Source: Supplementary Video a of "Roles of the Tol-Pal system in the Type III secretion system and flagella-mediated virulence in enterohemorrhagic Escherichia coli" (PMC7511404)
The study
The authors delete tolB or pal, genes for two members of the Tol-Pal envelope protein complex, in E. coli O157:H7 (EHEC) and compare the mutants with the wild-type parent in tests of motility, flagella, protein secretion and virulence.

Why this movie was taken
It is one of three videos (a, b, c) recording how the bacteria behave in liquid culture, alongside tests on semi-solid agar. The strain is not named in the caption or on the frames; from the order in the text, video a is probably the wild-type parent, with the tolB and pal mutants in the other two, but this is not certain. Bacteria were grown to late logarithmic phase in LB medium and filmed by phase contrast with a 100× objective. There is a single panel, with no fluorescent marker or stain. Scale bar 20 µm. No clock is printed and the frame interval is not stated.

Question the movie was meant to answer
Do the bacteria of this strain move in liquid medium, and if so, how and how many of them?

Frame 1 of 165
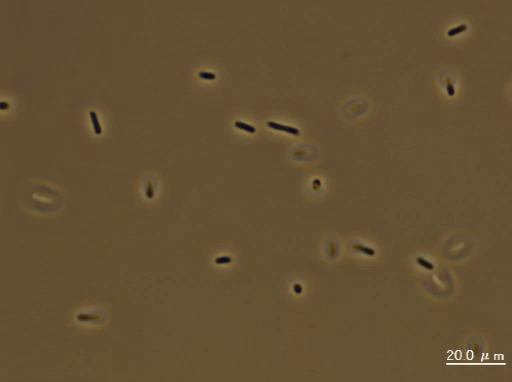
These are EHEC O157:H7 cells suspended in liquid, rod-shaped bacteria whose two-membrane envelope must grow, divide and anchor flagella. In motile E. coli, several flagella each turn on a rotary motor driven by proton flow across the inner membrane. Counterclockwise rotation bundles the filaments and pushes the cell through a run, while clockwise rotation of some motors loosens the bundle and lets it tumble onto a new heading. Tol-Pal spans this envelope: TolB is periplasmic, and Pal is a lipoprotein that ties the outer membrane to peptidoglycan and helps it constrict at division. The experiment asks whether cells of this strain swim, and what fraction do; the strain is probably wild type, but unconfirmed.

At this moment about twenty well-separated cells occupy different depths. Some lie flat and sharp, some are tilted with only one end in focus, and others are blurred into rings above or below the focal plane, so they are spread through the fluid rather than all settled on the glass. Most are single rods, and one longer cell with a faint waist is probably preparing to divide. No chains, which tol-pal mutants of E. coli can form, are evident. Flagella are too thin to see here, and one frame cannot separate swimming from Brownian drift.

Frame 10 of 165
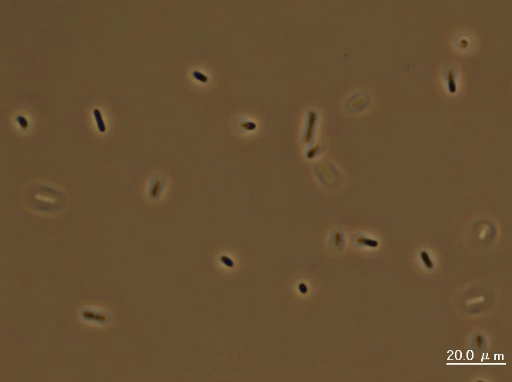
Part of this population now looks actively motile: a few cells travel and turn much more than their neighbours, as expected if flagellar motors drive only some of them. The long, waisted cell moves sideways and then swings through roughly a right angle, so its probable division stage has not stopped it moving. A cell at the opposite edge advances about a body length, two out-of-focus cells move further on diverging headings, and another pitches until it is nearly end-on. Diverging paths argue against bulk flow, and turning suggests tumbling or swimming out of the focal plane.

Most other cells shift only slightly, largely together, and some change tilt, which drift and Brownian rotation could explain. They may lack working flagella, have idle motors or be loosely attached to the glass. The first frames are identical, probably a held image rather than a pause by the bacteria, so speed cannot be estimated.

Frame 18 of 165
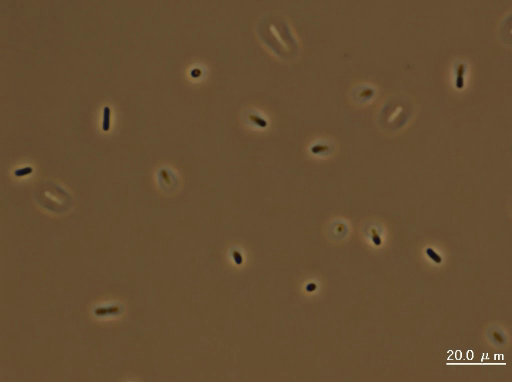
At least five of about twenty cells are now swimming, and they separate clearly from the drifters. One cell near the left edge covers about 17 µm. An out-of-focus cell in the middle and a long cell beside it each go about 30 µm, on diverging headings, and others leave past the opposite edge. The long cell also blurs as it goes, so its run carries it out of the focal plane.

Swimmers flip body angle from frame to frame, yet the left and middle ones keep the same general course. That fits body wobble, in which the cell body counter-rotates against an off-axis flagellar bundle, better than the tumbling suggested earlier, although brief tumbles between frames remain possible.

The remaining cells mostly shift about 3 µm in a common direction and turn or pitch gradually, as suspended, non-swimming rods would under slow flow and Brownian rotation. This shared drift makes firm attachment to the glass unlikely for most of them. Whether they lack flagella or have idle motors cannot be seen.

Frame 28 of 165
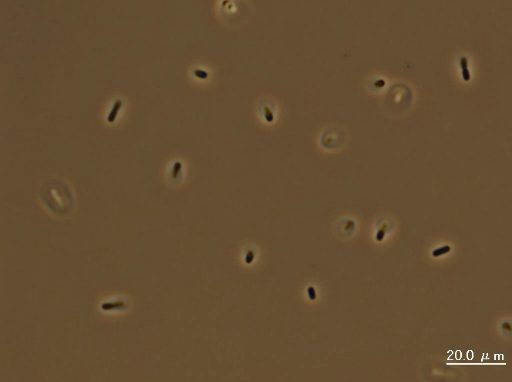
The swimming minority keeps crossing the field while most cells stay passive. The blurred long cell near the top runs steadily for about 20 µm on one heading and reaches the upper edge. There it slows, swings its axis and pitches nearly end-on instead of leaving, which fits a tumble, although the edge hides part of its body. The left-edge swimmer goes the other way, blurs and is gone partway through, and a new blurred cell enters from below against the drift. Because swimmers come and go, a count at one moment captures the motile fraction poorly.

One out-of-focus cell at upper right flips its body angle repeatedly but moves only about 6 µm, mostly early. That is faster reorientation than its neighbours show, so its flagella are probably turning, perhaps with repeated tumbles or a path partly along the optical axis.

Most of the other cells, including one with a clear waist, shift about 2–5 µm broadly together. They turn gradually and change focus in both directions, fitting weak flow plus Brownian motion rather than propulsion.

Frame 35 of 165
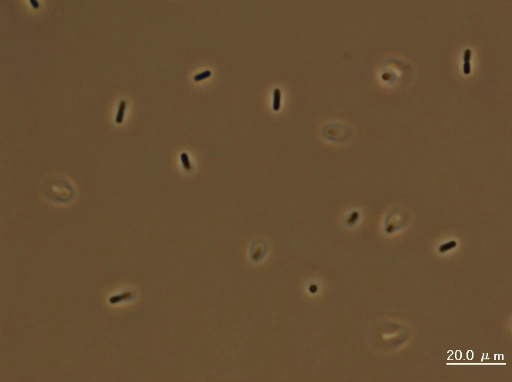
The motile minority keeps swimming while the rest of the population is carried passively. The out-of-focus cell that entered at the lower edge advances about 20 µm across the shared drift. It keeps roughly one course while its body axis swings from frame to frame, which again fits a wobbling body driven by a rotating flagellar bundle. The long cell levels from its end-on pose and moves off along the upper edge until it leaves view, probably a restart after a tumble. Another cell appears near the upper-left corner, too late to judge.

The cell at upper right still flips its angle repeatedly, but now makes about 9 µm of net progress, mostly late, well beyond its neighbours' drift. This strengthens the case that its motors are turning, though wobble and tumbles remain hard to separate.

Most others shift only about 1–4 µm and pitch slowly: one rod ends nearly end-on, another lies flat. The waisted cell also flattens into focus, exposing a clear midcell constriction. That fits division under way, but the clearer waist probably reflects its tilt rather than new constriction.

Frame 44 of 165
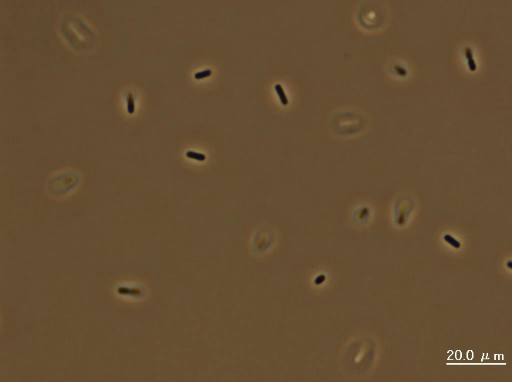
About three of the eighteen or so cells are now swimming, while the rest are carried passively. The blurred swimmer at upper right travels about 20 µm to the upper edge, flipping its body angle and ending nearly end-on. It separates here from a focused rod that only drifts about 4 µm, so the previous frame showed two cells overlapping at different depths, and the flipping belongs to the blurred one. Its sustained progress supports flagellar propulsion with body wobble.

The lower swimmer goes about 12 µm against the drift, also changing angle. The upper-left newcomer turns near the edge with little progress, then moves well into the field and out of focus. A tumble followed by a run could explain this, but uneven frame spacing prevents a firm reading.

The others shift about 0.5–5 µm in the shared direction. Two rotate by roughly 60° with little travel, consistent with Brownian rotation. One rod barely moves or turns, so it may be touching the glass.

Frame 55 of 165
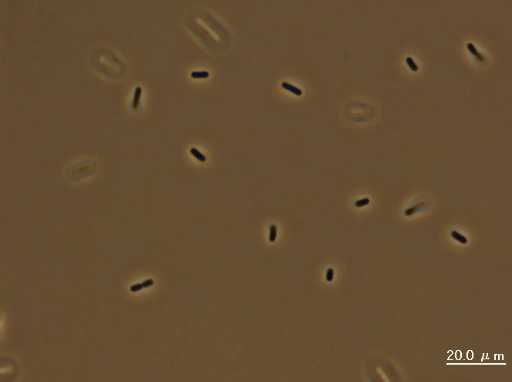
A small, changing minority keeps swimming under its own power while flow carries the rest. A long, out-of-focus cell enters from the top edge partway through and covers about 20 µm in even steps, its body roughly along its path, as expected of a run driven by a stable flagellar bundle. The upper-left swimmer goes about 14 µm across the drift, mostly early, then slows while its angle keeps changing; a tumble or movement in depth could explain this. The upper-right swimmer leaves at the top. The lower one also appears to leave, so the blurred cell now at the lower edge is probably another.

Most focused rods drift only 1–4 µm, but two blurred cells go about 5–8 µm in the same direction. Flow probably varies with depth, so their extra travel need not be propulsion. Several tilted rods level gradually into focus, including a lower-left cell whose midcell constriction becomes plain. That fits Brownian rotation revealing a division already under way.

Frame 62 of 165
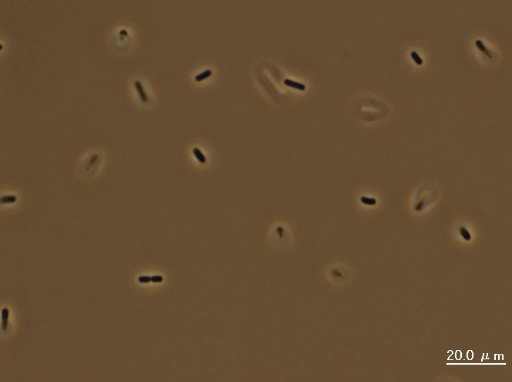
Two or three cells are still swimming while flow carries the rest. The long, out-of-focus cell continues its run for about 28 µm in fairly even steps. Its body stays roughly along its path, implying a flagellar bundle that holds together. It ends partly overlapping a sharply focused rod that neither swerves nor speeds up, so the two are passing at different depths.

The upper-left swimmer first turns almost in place, then moves about 10 µm toward the top edge, ending nearly end-on. Pausing, reorienting and moving off again fits a tumble followed by a new run, although movement in depth could mimic the pause. The blurred cell at the lower edge largely leaves view.

Most others shift 0.5–4 µm, and two cells entering from the left edge advance at a similar pace, so they are probably drifting in. Two short rods pitch gradually toward end-on, as Brownian rotation would produce. The lower-left dividing cell turns as a single unit, so its halves remain joined.

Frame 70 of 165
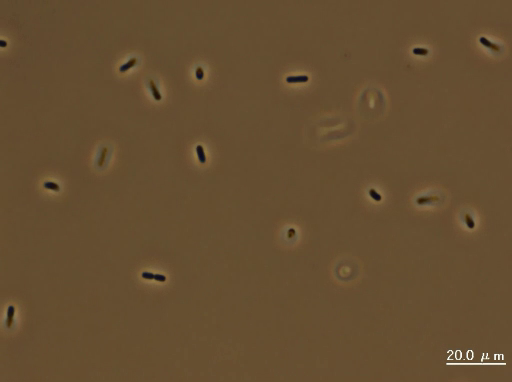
Three cells are now plainly swimming, and one of them has a midcell waist, so flagellar motors can run while division is probably under way. This upper-left swimmer goes sideways, slows, then comes back into the field. Its path of almost 20 µm gives only about 10 µm net. The sharp turn fits a tumble between two runs, though its body angle also swings along the way.

The long, out-of-focus cell continues for about 27 µm. Its course and body axis turn together in a smooth arc, suggesting a curved run with its flagellar bundle intact. Its smaller last step could be slowing or movement in depth.

One left-edge entrant that I called a probable drifter is a swimmer. It advances about 15 µm, flipping its angle repeatedly, so wobble during propulsion explains it better than the shared drift, which it roughly follows.

Most others shift 1–4 µm and turn or pitch as suspended rods would. The lower-left dividing cell tilts slightly, its halves still joined.

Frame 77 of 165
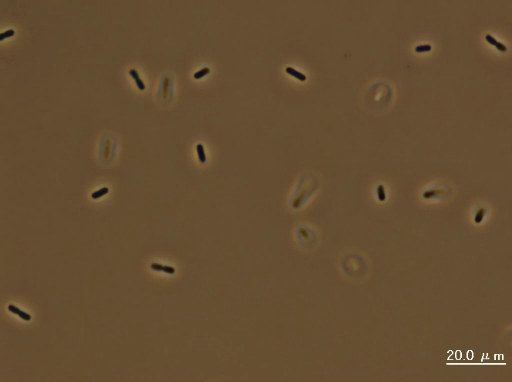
Four of about twenty cells show propulsion, but the swimmers are now in different states. The long, out-of-focus cell, which slowed at the end of its arc, swings its body sharply at the start and then travels about 22 µm on a new heading. That turn fits a tumble in which its flagellar bundle partly opened and re-formed, although wobble or movement in depth could contribute.

The left-edge swimmer covers about 16 µm while flipping its angle, once end-on, and holds its general course, again like a wobbling body on a run. The waisted swimmer gains only about 6 µm, turning strongly at first and then steadying, so it may be tumbling or slowing. A new swimmer cuts across the lower-right corner.

Most others drift 1–4 µm; one rod hardly moves and may be touching the glass. At least four cells, swimmers and drifters, now show midcell waists, as expected if late-log cells are still dividing.

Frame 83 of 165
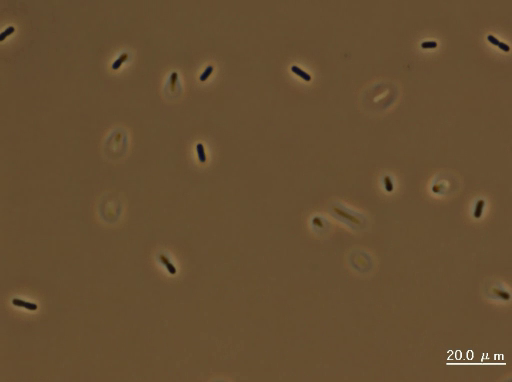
The long, out-of-focus cell switches from reorienting almost in place to running again. For about half the interval it gains only 2–3 µm while its body swings through steeply tilted poses. It then moves off about 15 µm on a new heading, roughly along its body axis. That pause, turn and restart is one of the clearest tumble-like sequences so far, probably a flagellar bundle loosening and re-forming, though movement in depth may contribute.

The left-edge swimmer, now well inside the field, does the same on a shorter body. Its run with the drift stops, it pitches toward end-on with almost no travel, then it sets off about 6–7 µm against the drift on a sharply different heading and blurs. This is too abrupt for the slow turning of its passive neighbours and fits a tumble into a run that also carries it out of the focal plane. The waisted swimmer gains about 8–9 µm, mostly mid-interval, then chiefly turns. Another cell enters at lower right against the drift, probably swimming.

Most others drift 1–5 µm. One rod below the upper-left group barely moves or turns, suggesting contact with the glass.

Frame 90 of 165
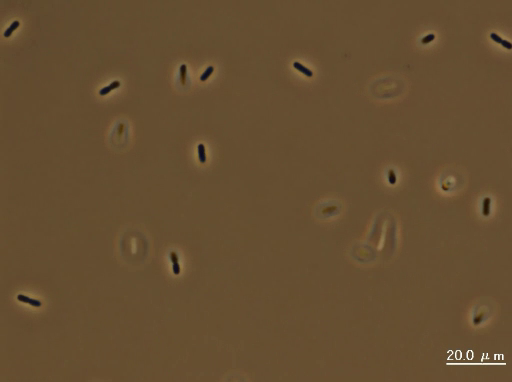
Four of about twenty cells are swimming, and they show both steady progress and stalling. The left-side rod that had abruptly tilted and blurred now travels about 14 µm against the shared drift at an even pace. Its body alternates between end-on and sideways poses while its course holds, so it is propelled, as a wobbling body on a run would be. The long, out-of-focus cell covers about 12 µm, mostly mid-interval, then nearly stops while its axis swings past vertical. Another tumble could explain this, but its contrast changes too, so movement in depth may hide some travel. The lower-right swimmer also jumps, then slows and reorients.

The upper-left swimmer goes about 10 µm against the drift with a clear waist and turns as one unit, strengthening the case that flagella can drive a dividing cell.

Most others drift 1–6 µm. Two focused rods barely move, perhaps held at the glass or in slower fluid beside it.

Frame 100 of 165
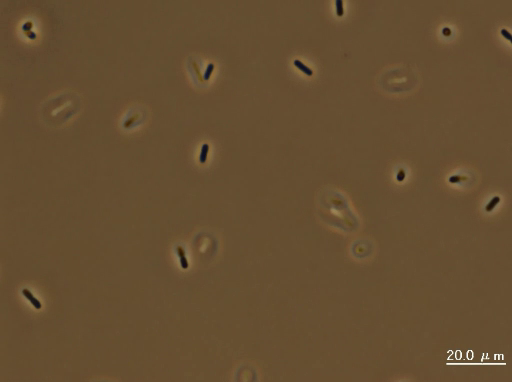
At least four of about twenty cells are swimming, and the lower-right cell that had stalled is running again. It levels into focus and then covers about 30 µm in fairly even steps, its body along its path, before leaving at the lower edge. That fits a flagellar bundle re-forming after a tumble.

The waisted upper-left swimmer pitches end-on, then goes about 17 µm against the drift and out of focus. A blurred swimmer covers about 24 µm with the drift but far faster, passing a waisted rod that does not swerve, so they are at different depths. The long cell nets about 16 µm on a bent path as its axis swings past 90°, suggesting another tumble or a tight curve. A newcomer at the top edge enters blurred, retreats and sharpens, probably swimming too.

Most others drift up to about 7 µm while slowly pitching. The paired shape at the upper-left edge is a second cell reaching a rod, not a division.

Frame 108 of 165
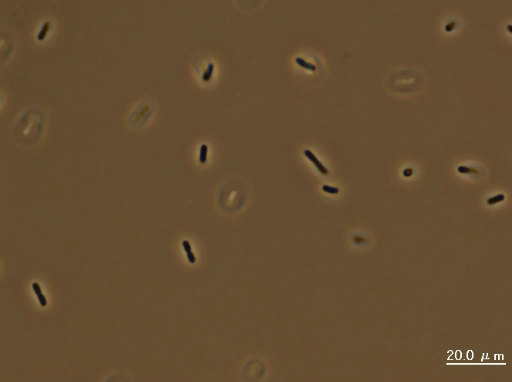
Five or six of about twenty cells are swimming, and the long cell, probably the one followed earlier, again reorients and then runs. It first swings its axis while overlapping a short rod and gaining little ground, then moves off along its body into sharp focus, nearly 20 µm overall. A tumble between runs fits. The short rod nets only about 5 µm but changes focus and angle abruptly, so it may be propelled in depth or jostled by the long cell.

The top-edge newcomer is now clearly swimming: it goes about 20 µm against the drift and passes a focused rod that keeps its place, so they are at different depths. The blurred lower swimmer covers about 19 µm at a fairly even pace while flipping its body angle, again like wobble during a run.

The upper-left pair separates as the swimmer leaves, confirming two cells. Most others drift about 1–5 µm; two level out, exposing waists without evidence of further constriction.

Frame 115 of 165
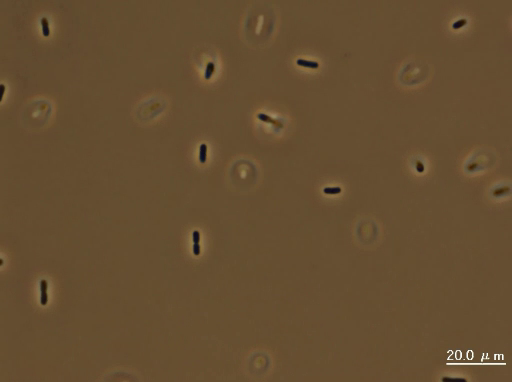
About four of roughly twenty cells are swimming, and the long cell shows a run followed by a stall. It goes nearly 20 µm in sharp focus with its body along its course, as a stable flagellar bundle would drive it. It then pitches steeply and reorients with little net travel. A tumble could explain this, but it overlaps the blurred swimmer coming from near the top, so contact or a hydrodynamic nudge is also possible. That swimmer covers about 20 µm against the drift.

The blurred cell at mid-field advances about 9 µm, then gains almost nothing while its angle keeps flipping. Reorientation without progress fits wobble alone poorly; tumbling or movement in depth is likelier. Another blurred cell enters from the top edge, moving about 8 µm against the drift, so it too is probably propelled.

Most others shift 0.5–5 µm and pitch slowly. The central dividing rod rotates and drifts as one unit, its halves still joined.

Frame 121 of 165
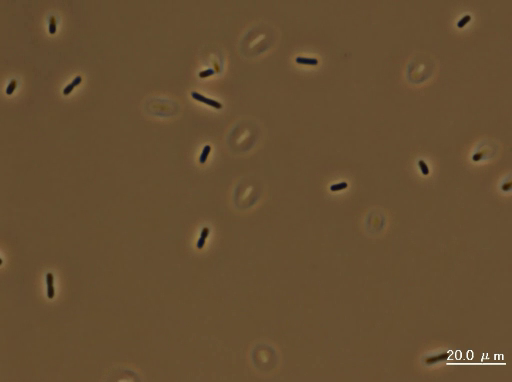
Six of about twenty cells look self-propelled now, and the long cell has left its stall and is running again. It levels into focus and covers about 22 µm in fairly even steps, its body roughly along its course, as a re-formed flagellar bundle would drive it.

The blurred swimmer that had overlapped it heads the other way for about 25 µm. The mid-field cell, which had stalled, speeds up and gains about 12 µm. These two probably pass each other, although their identities are briefly ambiguous where they overlap, and both keep flipping body angle.

The waisted swimmer that had gone out of focus at upper left tips quickly back into focus, its two halves still joined, and advances about 13 µm, well beyond the drift. It is the same probable divider as before, so its motors have kept working over a long stretch rather than this being a new case. A cell entering at lower right gains roughly 10 µm while reorienting strongly. The blurred cell near the top flips repeatedly for only about 5 µm.

Most others drift 1–4 µm. Near top centre, a rod swings away from a second, blurred body: either overlapping cells or hinged daughters.

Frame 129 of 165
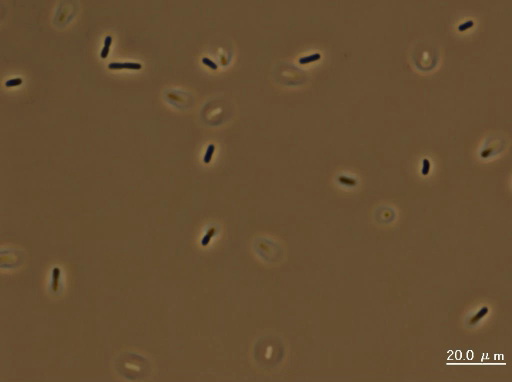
Six of roughly twenty cells are swimming now, on clearly diverging courses that no shared flow could produce. The long cell runs about 30 µm with its body roughly along its path, as a stable flagellar bundle would drive it, and ends beside the waisted swimmer at upper left. That swimmer gains about 17 µm while swinging its body repeatedly, still in one piece, so propulsion of a probably dividing cell is sustained.

The two blurred mid-field swimmers separate, one going about 13 µm and the other 20 µm the opposite way, supporting the idea that they passed each other. The blurred cell near the top stops merely flipping and travels about 15 µm. The lower-right cell reorients early, then swims away, about 20 µm overall, fitting a tumble followed by a run.

Most others drift 1–6 µm and pitch slowly. The top-centre rod rotates strongly beside its blurred neighbour without a consistent shared end, favouring overlapping cells over hinged daughters.

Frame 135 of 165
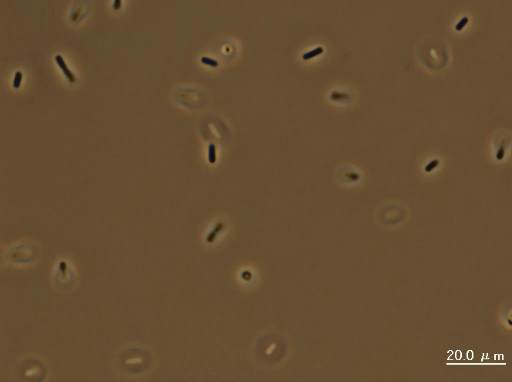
Six or seven of about twenty cells are swimming, and the long cell again ends a run by reorienting. It travels about 20 µm along its body axis, slows over the last two steps while other swimmers keep their pace, then swings by roughly 50°. That fits its flagellar bundle loosening in a tumble, although a slight focus change allows some movement in depth. The waisted swimmer beside it separates freely and goes about 15 µm to the top edge, body along its path and still in one piece.

One blurred mid-field cell covers about 18 µm and comes into focus. Another flips repeatedly for only 6 µm, so its motors are probably turning with little net progress. A lower cell goes about 12 µm against the drift, then stalls end-on. The lower-right swimmer reaches the edge, and a likely swimmer enters at lower left.

Most others drift 1–5 µm. At top centre, the blurred body turns end-on apart from its neighbouring rod, further favouring two separate cells.

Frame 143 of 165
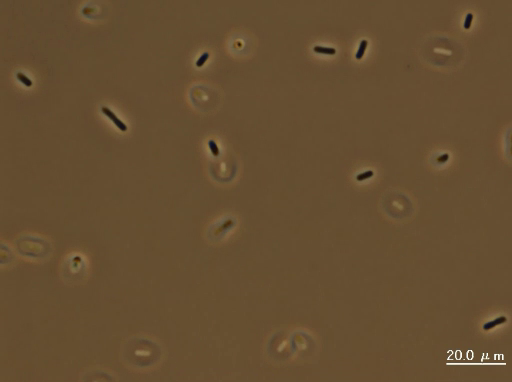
Five of about twenty cells are clearly swimming, and three restart after reorienting, which suits alternating runs and tumbles. The long cell first pitches almost end-on with little travel, then levels and runs about 24 µm on a new heading, gaining most of it late. The stalled end-on lower cell also levels and goes about 30 µm out of focus, so its stall was temporary. The swimmer at upper mid-field turns nearly in place before running about 17 µm into focus. The probable lower-left swimmer covers about 23 µm with the drift, far faster than neighbours, confirming propulsion.

A blurred cell crosses a focused rod, advancing about 13 µm while the rod barely shifts, so they pass at different depths. At lower right, a cell coming in from the edge levels to expose a waist; it may be the swimmer that reached the edge, turned back.

Most others drift 1–6 µm. The top-centre pair moves apart, confirming overlapping cells, not hinged daughters.

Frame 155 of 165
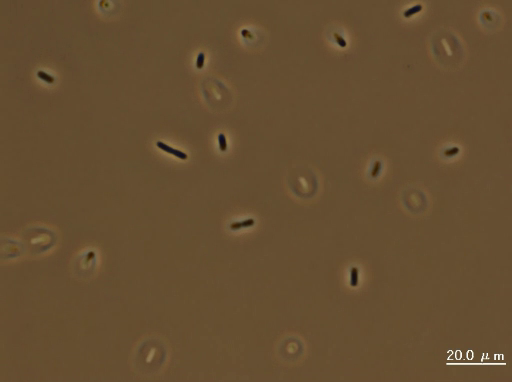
Five of about twenty cells are swimming, and at least two change between travelling and reorienting. The long cell repeats its stall and restart: it pitches steeply in place, levels, then runs almost 20 µm while its course and axis curve together, as a re-formed flagellar bundle would drive it. One of the overlapping lower cells goes nearly 30 µm into sharp focus, then stalls while its tilt and depth change abruptly. A tumble or movement in depth could explain this. The other hardly moves, so they were separate cells.

The blurred swimmer leaves the focused rod undisturbed and covers about 27 µm, flipping its body angle and slowing at the end. An upper rod runs about 20 µm toward the top edge. The lower-right waisted cell swings sharply and then swims out of view, another probable divider with working motors.

Most others drift 1–7 µm. The central rod levels, exposing a deep constriction with its halves still joined; its tilt hid this before, so new constriction need not be involved.

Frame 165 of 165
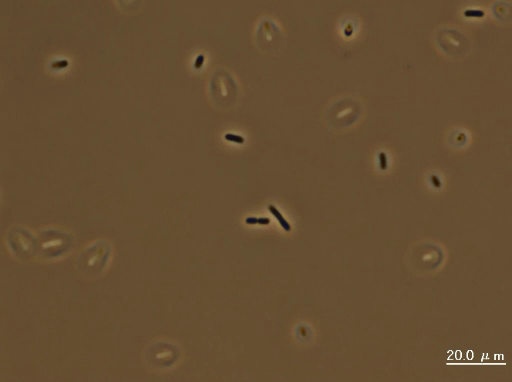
Four of about twenty cells are clearly swimming at the end, with the long cell making one of its longest runs here. It covers about 43 µm with its body mostly along its path, as a persistent flagellar bundle would drive it, then swings as it passes the deeply constricted rod. That rod levels but stays joined and gains only about 5 µm. Both are in focus, so a touch or hydrodynamic nudge is possible, as is Brownian rotation. A short rod nearby also turns gradually.

The lower-right rod restarts, travelling about 26 µm and out of focus. The slowed mid-field swimmer regains about 27 µm while flipping its angle, and the top-edge rod covers about 20 µm. Most others drift 0.5–7 µm.

Across the movie, this strain does swim in liquid, with run-and-tumble-like behaviour in a changing minority, roughly two to seven cells at once. No chains appeared. Why the others stay passive, and which strain this is, remain unknown.

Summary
EHEC cells swim when proton-driven motors turn flagella anchored in the envelope; in other work on E. coli, bundled filaments drive runs, and loosening of the bundle lets the cell tumble. Flagella and Tol-Pal are not visible here, so only their possible consequences can be judged. By frames 10–18 a few rods had separated from neighbours that drifted and turned slowly together, as weak flow and Brownian rotation would carry them. Swimmers followed diverging courses, some against the drift. A long cell ran along its axis, pausing to pitch or turn almost in place before restarting (about 79–81, 113–116, 135–138 and 144–149). It was probably one cell throughout, with the same length of about 12 µm early and late, despite a gap out of view at 33–48. Its run at 117–134 covered about 64 µm. A shorter swimmer stalled at 77–81 and left on a new heading. Shorter swimmers often flipped body angle while holding course, probably through body wobble. One waisted cell swam from about 63 to 135 without separating, and a second swam at lower right. Roughly two to seven of about twenty cells swam at once, with no chains evident.

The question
The movie clearly shows that this strain swims: frames 10–18 separate swimmers from drifters, frames 121–129 show six swimmers on diverging courses, and 117–134 and 149–165 show the longest runs. How they swim is fairly well supported as runs broken by tumble-like stalls and turns, but movement in depth can mimic a stall. How many swim is only estimated: about 10–35% at a time, with cells entering, leaving and changing focus. Speed cannot be given without a frame interval. Distances use the printed scale bar, by which rods look about 5 µm long and 1.8 µm wide; that is large for E. coli, so they may be overestimates.

Videos b and c show no swimmers, only slow shared drift and gradual turning like that of the passive cells here. Video a is the only motile one of the three, which fits the wild-type parent, although no strain is named. In uropathogenic E. coli, deleting tolB cut soft-agar spread from 34 to 3 mm and impaired flagella [PMC6698795]. If b and c are the mutants, the same link would hold here, but none of these videos shows whether flagella are missing or idle.

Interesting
1. Waisted cells swim (one at 63–135, another at about 141–155). Flagellar propulsion probably continues during constriction, with both halves moving as one. Waisted cells in videos b and c only drift, so the waist alone does not mark motile cells. I am confident that they swim, but less sure of their division stage. Imaging labelled flagella and FtsZ in live cells would show stage and where filaments sit.

2. Passive and motile cells share one culture throughout. This could reflect variable flagellar gene expression, idle motors, or flagella sheared off in handling. Mixed cultures are common: in one study about 48% of E. coli swam at first and 16% six hours later [PMC5435708]. The split is clear; its cause, and whether it is stable, are unknown. A flagellin reporter, filament staining and longer 3D tracking of single cells could separate these.

3. Body swing seems to shrink with length. The long cell, about 12 µm, stays within roughly 5–10° of its course on clean runs (107–112, 117–134), the waisted one of about 8 µm within about 10° (118–129), while two short swimmers of about 6 µm swing by about 40° (7–20, 62–77). Greater length may resist wobble. Cephalexin-elongated E. coli hold their heading longer [PMC5435708], but that tracking averaged wobble out. My confidence is moderate, since this rests on a few cells. Fast tracking of body angle across many lengths would test it.

